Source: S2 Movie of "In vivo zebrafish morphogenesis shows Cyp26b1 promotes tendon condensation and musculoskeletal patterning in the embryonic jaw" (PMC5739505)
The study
The authors image living zebrafish embryos to follow how muscles, tendons and skeleton are put together in the lower jaw, and test the role of Cyp26b1, an enzyme that breaks down retinoic acid. Cranial tendons derive from the neural crest.

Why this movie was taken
To film muscles and tendon progenitors (tenoblasts) together in the ventral jaw, with and without Cyp26b1. Embryos carry two transgenes: 503unc:EGFP marks muscles (shown grey) and scxa:mCherry marks tenoblasts (shown green). Left panel: control. Right panel: embryo injected with a cyp26b1 morpholino (MO), which reduces Cyp26b1 function. Both are confocal projections, ventral view, anterior to the left. The printed clock, in hours post-fertilization, runs from about 51:00 to about 70:00. Scale bar 50 µm. Arrows and arrowheads were added by the authors; in the first frame the arrows mark the intermandibularis muscles of the first pharyngeal arch. Some frames are repeats.

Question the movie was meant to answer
How do tenoblasts and jaw muscles behave over time near the ventral midline, and does this differ between the control and the cyp26b1 MO embryo?

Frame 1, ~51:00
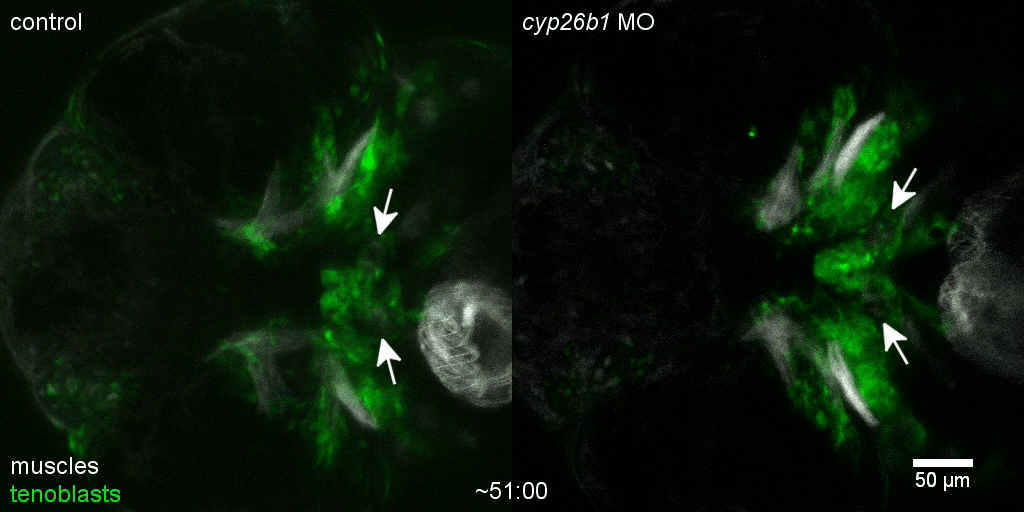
The embryo is building its lower jaw from two lineages: mesoderm-derived muscle cells, which fuse into contractile fibres, and neural crest-derived tenoblasts, which will secrete the matrix tying those fibres to cartilage and to each other. In zebrafish head development generally, scxa-positive tenoblasts can arise without muscle but need it to persist and mature, so the two tissues must find each other at the right places. Cyp26b1 degrades retinoic acid; its knockdown should raise retinoic acid locally, testing whether this signal must be restrained for muscles and tenoblasts to assemble at the midline.

At about 51 h, assembly is uneven. Lateral jaw muscles, probably including the adductor mandibulae, already form bright, straight 503unc:EGFP bundles bordered by tenoblasts, and cardiac muscle labels strongly behind the jaw. The intermandibularis muscles (arrows) are barely detectable, suggesting that they are still early in differentiation, yet scxa:mCherry tenoblasts already cluster at the midline between them, preceding robust muscle there.

Both embryos have this basic plan. The morphant's midline cluster looks narrower, and its lateral tenoblast fields broader and denser, but single embryos with slightly different orientation cannot yet establish a Cyp26b1 effect.

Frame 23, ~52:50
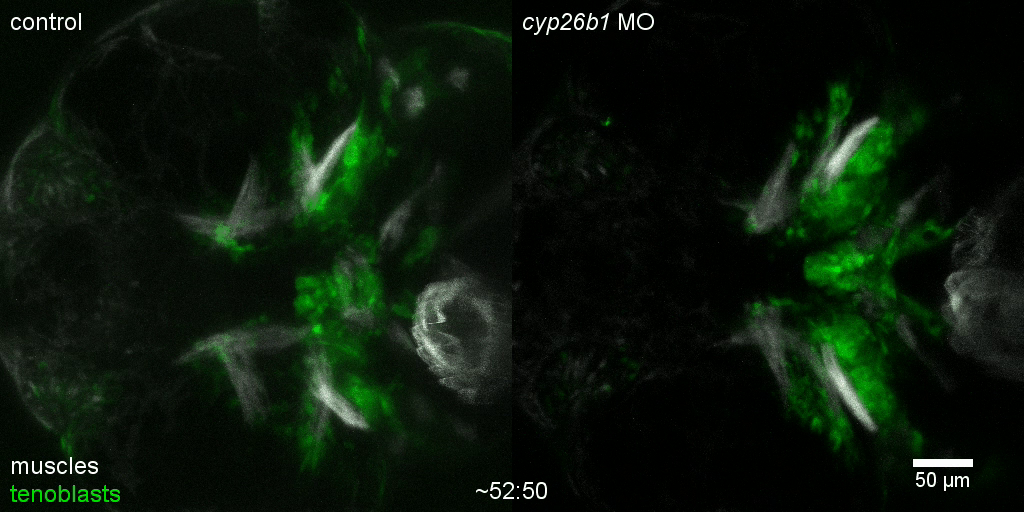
Muscle differentiation is now catching up with the tenoblasts at the midline. In the control, the intermandibularis muscles have gone from barely detectable to small, faint 503unc:EGFP patches on either side of the scxa:mCherry cluster, and a still fainter strand begins to link them across the midline through the tenoblasts. The likely cause is myoblasts switching on late muscle genes and beginning to form fibres, although some movement into the imaged volume could contribute. The muscle lies within or against the tenoblasts, so it is forming at a site they already occupy.

Just behind, a paler oblique muscle, probably interhyoideus of the second arch, lengthens and brightens in the control; its counterparts also become clearer in the morphant. The first-formed lateral muscles brighten in the control too, consistent with continued accumulation of muscle proteins.

The morphant's intermandibularis muscles also become faintly visible beside its narrow, wedge-shaped midline cluster. Cyp26b1 knockdown therefore has not blocked muscle differentiation here, and tenoblasts persist in both embryos with no clear loss.

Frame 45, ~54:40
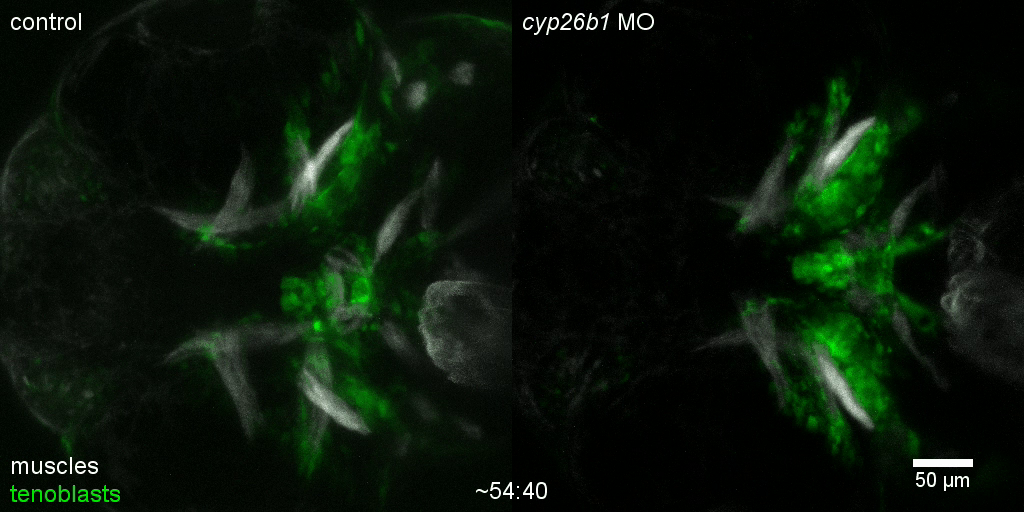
In the control, the midline is turning from a mixed cluster into ordered muscle and tendon compartments. The 503unc:EGFP strand that crosses the midline is now distinct, joining the muscle on both sides and separating a forward group of scxa:mCherry tenoblasts from a brighter group behind it. The strand is probably intermandibularis anterior, and the lateral muscle extending backward the early intermandibularis posterior. Local sorting of the two cell types, or fibres forming between resident tenoblasts, could each produce this pattern.

The control's interhyoideus brightens and thickens, its tapered medial end reaching toward the rear tenoblasts, a likely future attachment site.

The morphant's interhyoideus also becomes clearer, so second-arch muscle differentiation continues. Its intermandibularis muscles stay faint beside a compact tenoblast wedge, with no distinct cross-midline strand. That may reflect altered organization, delay or a different tilt; one embryo cannot separate these.

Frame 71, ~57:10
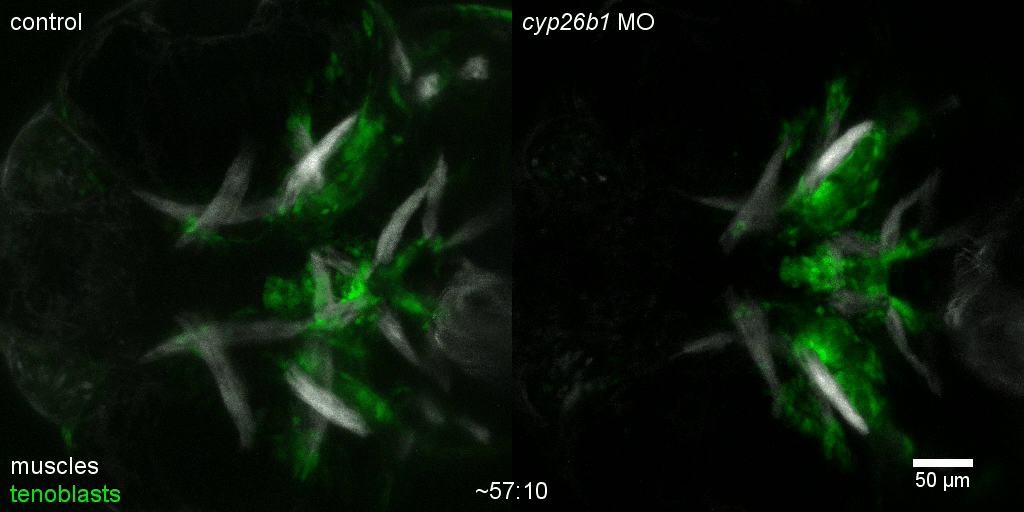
In the control, the first- and second-arch muscles are converging on a shared tenoblast hub at the midline. The transverse intermandibularis anterior sharpens, and the oblique first-arch strands running back from it, probably intermandibularis posterior, brighten as their tips approach the interhyoideus pair, which thickens and lengthens. Between these tips the rear scxa:mCherry cells gather from a blocky cluster into a compact, irregular junction, the group the authors outlined. Local cell rearrangement, perhaps guided by contact with muscle tips, could produce this; in other vertebrate tendons, muscle-derived signals sustain tenoblasts. Tenoblasts also become visible behind the junction, though a shift in the imaged depth may contribute.

The morphant's interhyoideus and flanking intermandibularis muscles also strengthen, so differentiation continues. Its tenoblasts, however, remain a long midline wedge with rear arms, separating the muscles without a clear transverse strand. The authors' much larger outline suggests failed condensation or excess tenoblasts, but it includes the forward cells omitted from the control outline, so the areas are not directly comparable.

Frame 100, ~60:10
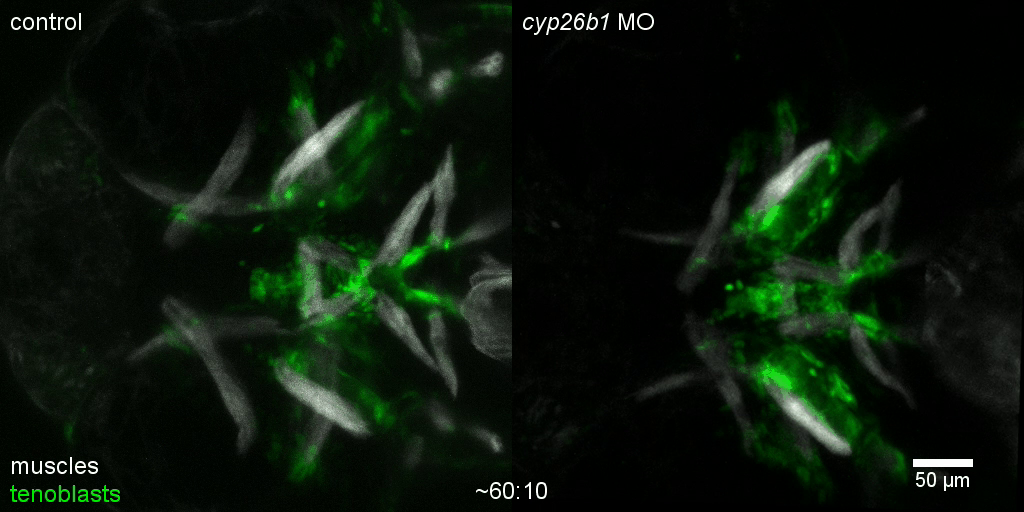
In the control, tenoblasts are refining from a cluster into tendon-like strands. Behind the hub, scxa:mCherry cells lengthen and brighten into two arms diverging toward the heart (authors' arrows), probably prospective sternohyoideus tendons, with faint muscle lying behind. Cell elongation and alignment, perhaps under early muscle tension, could produce this. Intermandibularis anterior and the two posterior strands sharpen into a triangle whose tip meets the interhyoideus pair at the compact hub, and a second muscle beside each interhyoideus, probably hyohyoideus, becomes clearer.

The morphant's rear arms are not new: tenoblasts already reached back from its wedge on both sides at 51:00, and they now brighten but stay shorter and broader. A faint transverse muscle strand now crosses the wedge, so its earlier apparent absence favours delay or obscuring tenoblasts over failure to form. Its intermandibularis posterior strands lengthen and their rear ends draw several µm closer, yet they run nearly parallel and meet the interhyoideus at two separate points with tenoblasts spread between them. Reduced Cyp26b1 thus seems to spare muscle differentiation but to be associated with poor convergence on one junction, though some tilt and drift remain.

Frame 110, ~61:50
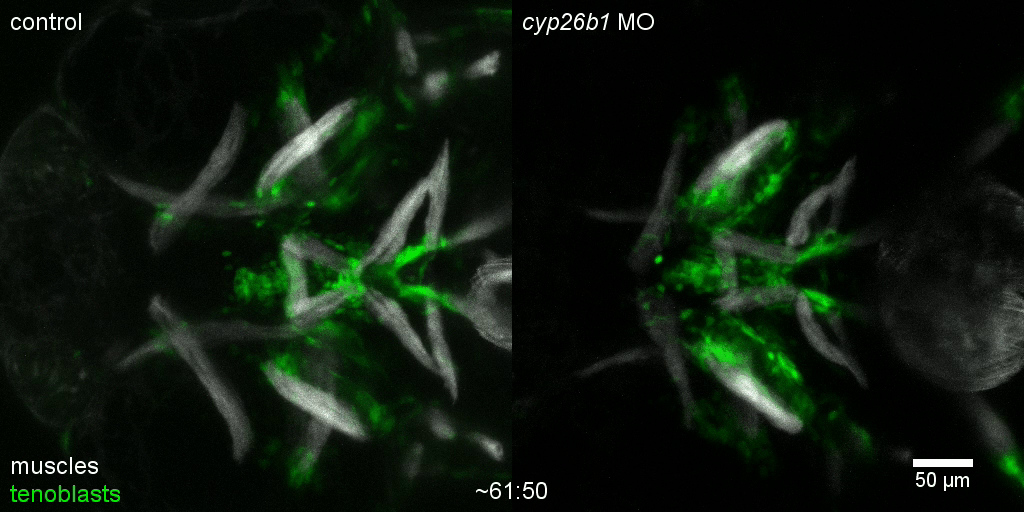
The control is starting a second midline tenoblast site behind the first. A thin thread of scxa:mCherry cells, absent at 60:10, spans the gap between the rear arms from about 61:20, as the probable hyohyoideus muscles extend medially to the edges of those arms. Cells may be moving in from the arms, or resident cells may be raising scxa expression. The hub itself stays compact, but the interhyoideus muscles lengthen by about 5 µm, so a settled attachment is being carried on a growing jaw.

The morphant's intermandibularis anterior changes most: its 503unc:EGFP strand becomes a distinct bar linking the front ends of the two posterior strands, as in the control. This strengthens the case that the muscle was delayed or obscured rather than missing. Muscle protein accumulation, thinning of overlying tenoblast signal or drift may each contribute.

The morphant's posterior strands draw together by only a few µm. Their rear ends still meet the interhyoideus muscles at two points, roughly 30–35 µm apart, with patchy tenoblasts between. Reduced Cyp26b1 therefore appears to affect the shared attachment site more than muscle differentiation, although slower condensation remains possible.

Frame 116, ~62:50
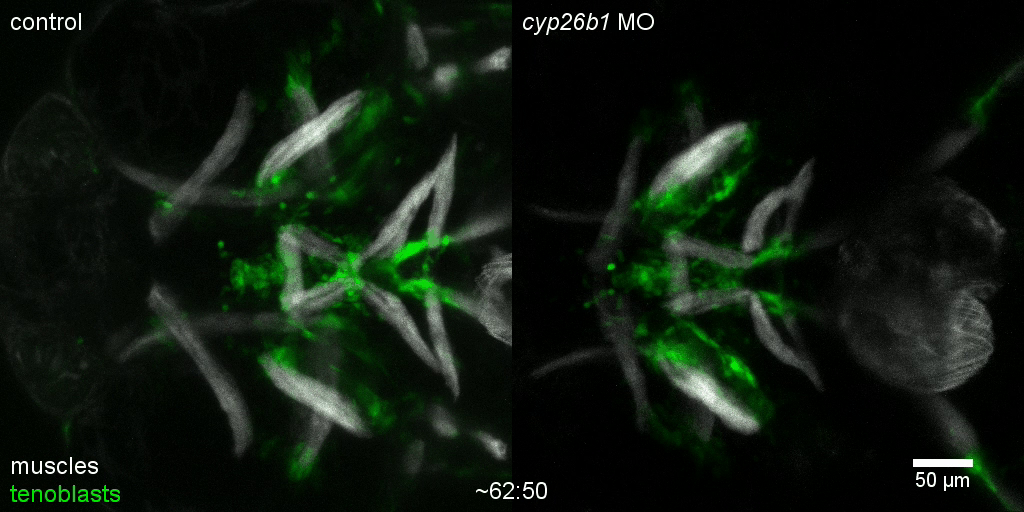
The control keeps building its second midline tenoblast site. The thread between its rear scxa:mCherry arms brightens by roughly half and gains small bright nodes, probably individual tenoblasts, as one hyohyoideus tip comes to overlap the nearest arm. In adult zebrafish the hyohyoideus inferior muscles of the two sides meet at a midline aponeurosis [PMC2270811], so this may be its precursor. The compact hub holds.

In the morphant, the intermandibularis and interhyoideus muscles travel forward together by roughly 40 µm, and the heart comes with them. This is mainly drift within the mount, not muscle migration; it also brings more of the heart and posterior muscles into view. The rear ends of the posterior strands come a few µm closer, to about 30 µm, but still meet the interhyoideus muscles separately with dispersed tenoblasts between them. Between the rear arms only a very faint thread of tenoblast signal is visible, and it does not brighten.

The dispersed tenoblasts and arms look somewhat dimmer, making the muscle outlines clearer. Reduced scxa expression or cell dispersal is possible, but a change in imaging depth could explain it too.

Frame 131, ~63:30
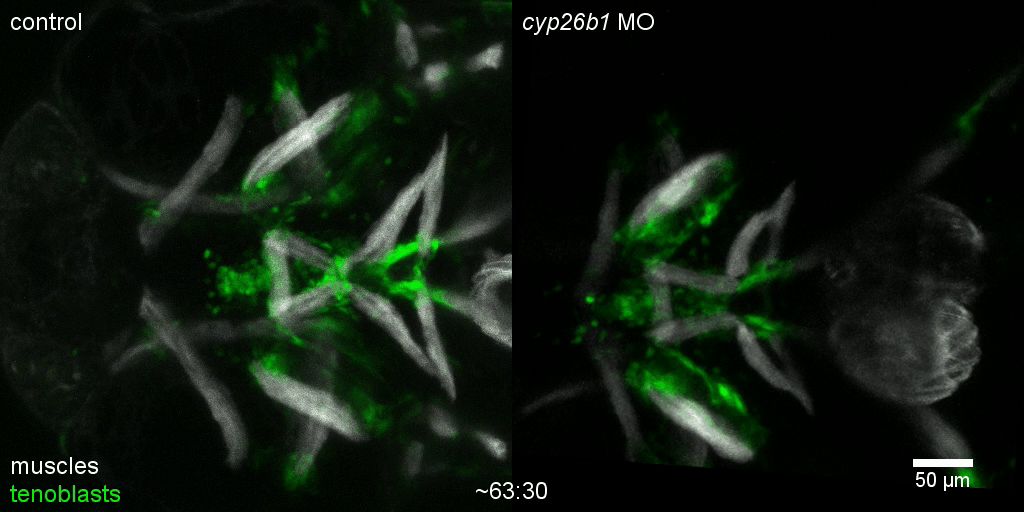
The control's second midline tenoblast site thickens quickly over these 40 minutes. The thread between the rear arms brightens by more than half and becomes a chain of scxa:mCherry cells continuous with one arm, lying where the hyohyoideus tips are heading; at 63:00 the authors' arrowhead points into this space. Cell recruitment, rising scxa expression or both could do this. The hub (paired arrows) still joins the first- and second-arch muscles, while the interhyoideus lengthens by a few µm.

In the morphant, each intermandibularis posterior still abuts the interhyoideus on its own side (authors' arrows), and a tenoblast arm runs back from near each junction. Muscle ends and tenoblasts therefore meet on each side. What is missing is gathering at the midline: dispersed tenoblasts lie between the muscles, and the space between the rear arms holds only its faint thread. Excess retinoic acid may interfere with tenoblast condensation, or may widen the surrounding skeletal tissue and so hold the sides apart; this movie labels neither.

The morphant's junctions stay about 30 µm apart, so their slow narrowing has stopped. Its whole jaw shifts together, which is drift.

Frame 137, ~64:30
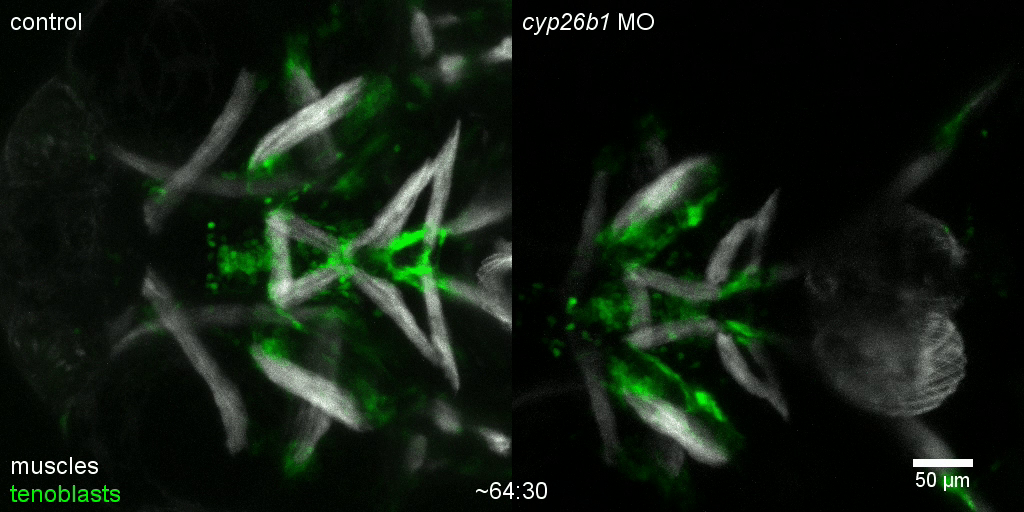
In the control, tenoblasts at the second midline site condense into a bright column that meets the medial tip of one hyohyoideus, so muscle and tendon precursor are now in contact there. The site brightens by roughly 40% over the hour, while the hub stays compact and the interhyoideus lengthens by about 5 µm. The order, with thread first and muscle contact later, suggests that tenoblasts occupy the site before the muscle arrives.

The morphant shows no matching change between its rear arms. Its intermandibularis posterior ends still abut the interhyoideus on each side, about 30 µm apart, with patchy tenoblasts between them. Its jaw moves forward by some 15–20 µm as a unit, again drift. An hour with no measurable closure argues further against a short delay.

At the front of the midline tenoblast group, a few small, round scxa:mCherry spots become more distinct in both embryos. They may be loosely attached tenoblasts, or rounded, dying cells or their fragments; without a death or nuclear marker, these cannot be separated. Because both embryos show them, they are not evidence of a Cyp26b1 effect.

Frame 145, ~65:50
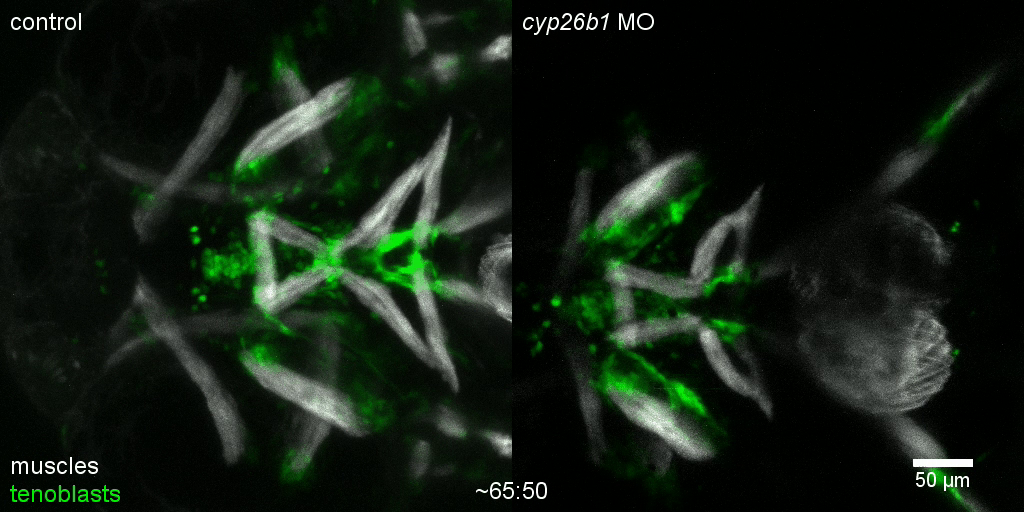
The control's second midline site becomes a dense wedge, with scxa:mCherry signal up by nearly half, filling the space where the hyohyoideus tips approach each other. Tenoblasts are thus accumulating at the midline hours after the hub formed, by recruitment, higher scxa expression or both.

The control's hub, front lateral muscles and eye muscles move forward together by about 8–10 µm, while the lateral ends of the second-arch muscles and the heart barely move, so the interhyoideus on the tracked side lengthens by about 7 µm without losing the hub. Uniform drift cannot do this. In zebrafish faces generally, growing cartilage displaces muscle attachments and stretches the muscles [PMC10224984]; that probably applies here, though cartilage is unlabelled and tilt may contribute.

In the morphant, first- and second-arch muscles shift forward by about 12 µm as a unit, and the interhyoideus does not lengthen. Its junctions stay about 30 µm apart, with no tenoblast gathering between its rear arms. One rear arm looks thinner and more strand-like, suggesting cell elongation, though a depth change could do this. The small round scxa:mCherry bodies in front persist in both embryos.

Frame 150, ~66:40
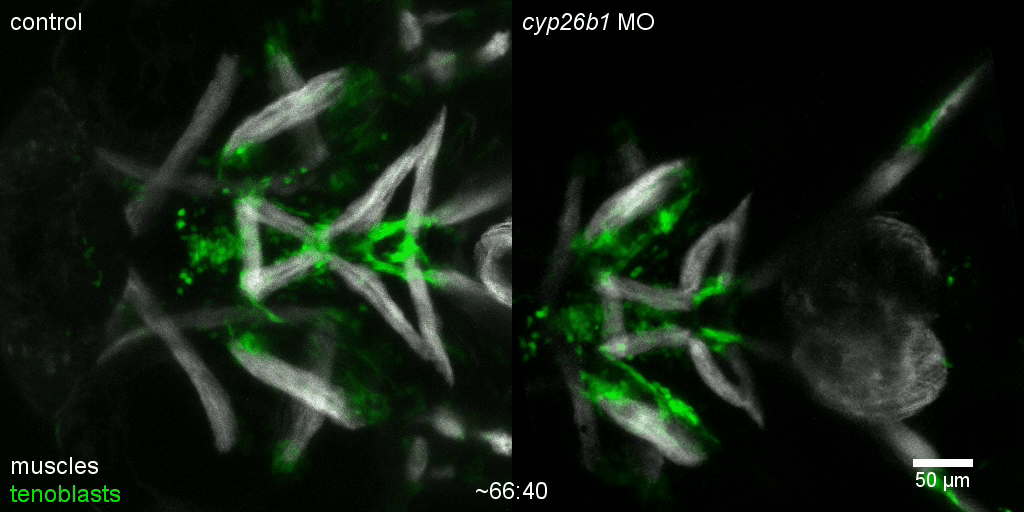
The control's wedge behind the hub is nearly complete: its scxa:mCherry signal rises only slightly, so the fast phase of tenoblast gathering is ending. The rear arms stay continuous with the fronts of the faint muscles behind them, the expected arrangement for sternohyoideus tendons.

The control's jaw keeps lengthening. The midline and the lateral first-arch muscles move forward by about 8–10 µm, but the second-arch tips move roughly half as far, so the interhyoideus gains several µm more while its medial end stays at the hub. Growth that carries the front of the jaw forward is the likeliest cause, although the whole jaw also shifts sideways and some tilt is possible.

In the morphant, the lateral jaw muscles briefly distort near 66:20 and then recover, probably a twitch or slip during scanning. Both junctions survive it and remain about 30 µm apart, with tenoblasts still dispersed between the muscles, no midline convergence and no wedge between the rear arms.

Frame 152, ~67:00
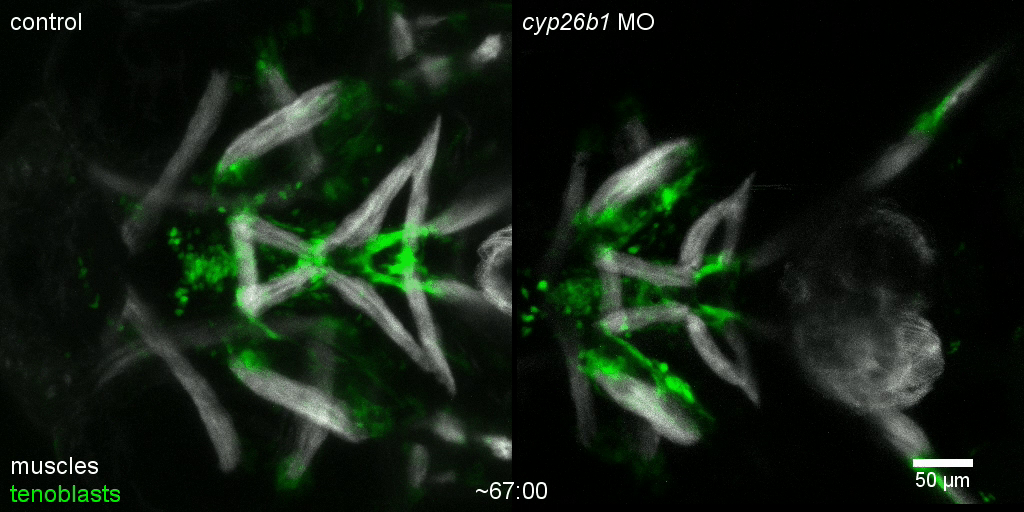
The attachments hold again over these 20 minutes, in line with contacts being maintained. In the control, the first- and second-arch muscles stay joined at the compact tenoblast hub, the dense wedge behind it stays between the hyohyoideus tips, and the whole jaw slips sideways by about 12 µm. The morphant's jaw slides sideways too, by roughly 15–20 µm, while its heart moves less, suggesting a small tilt or bend of the embryo. Its intermandibularis posterior and interhyoideus ends travel together as two junctions, still about 30 µm apart, with weak, scattered scxa:mCherry cells between them.

One local change appears in the morphant: a round scxa:mCherry body becomes distinct beside the thin tenoblast strand running back from the lateral end of the intermandibularis. A tenoblast there may be rounding up to divide, detaching or dying, or may simply have entered the imaged depth; a single frame cannot say. The strand itself stays continuous, so tenoblasts can align in the morphant even where the midline site has not condensed.

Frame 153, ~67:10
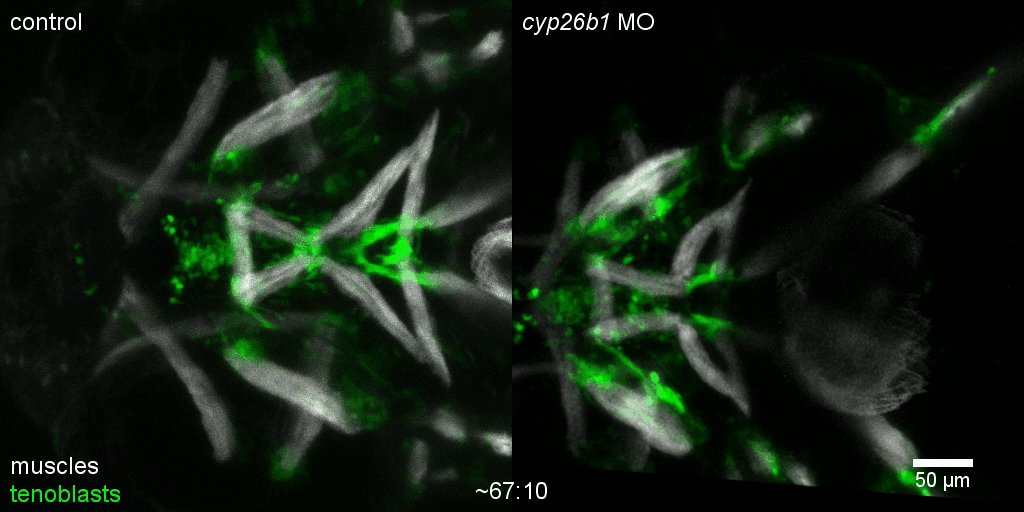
The jaw attachments are unchanged in these 10 minutes, and what looks new in the morphant is mostly tissue coming into view. Lateral muscles and tenoblasts behind its jaw appear all at once, too fast for differentiation, while the heart dims, so the imaged depth or field has probably shifted. The heart's ragged edge fits beating during the scan.

The wider view makes one arrangement clearer. A muscle, probably sternohyoideus, can be followed faintly from near a rear tenoblast arm back past the heart, where scxa:mCherry cells lie between two stretches of muscle. In zebrafish generally this muscle is segmented, so these may be tenoblasts of a connective septum. Reduced Cyp26b1 therefore has not prevented muscle-tenoblast association here.

The morphant's two midline junctions remain about 30 µm apart, and the control hub stays compact. The round scxa:mCherry body beside the lateral strand persists, with no division or fragmentation visible.

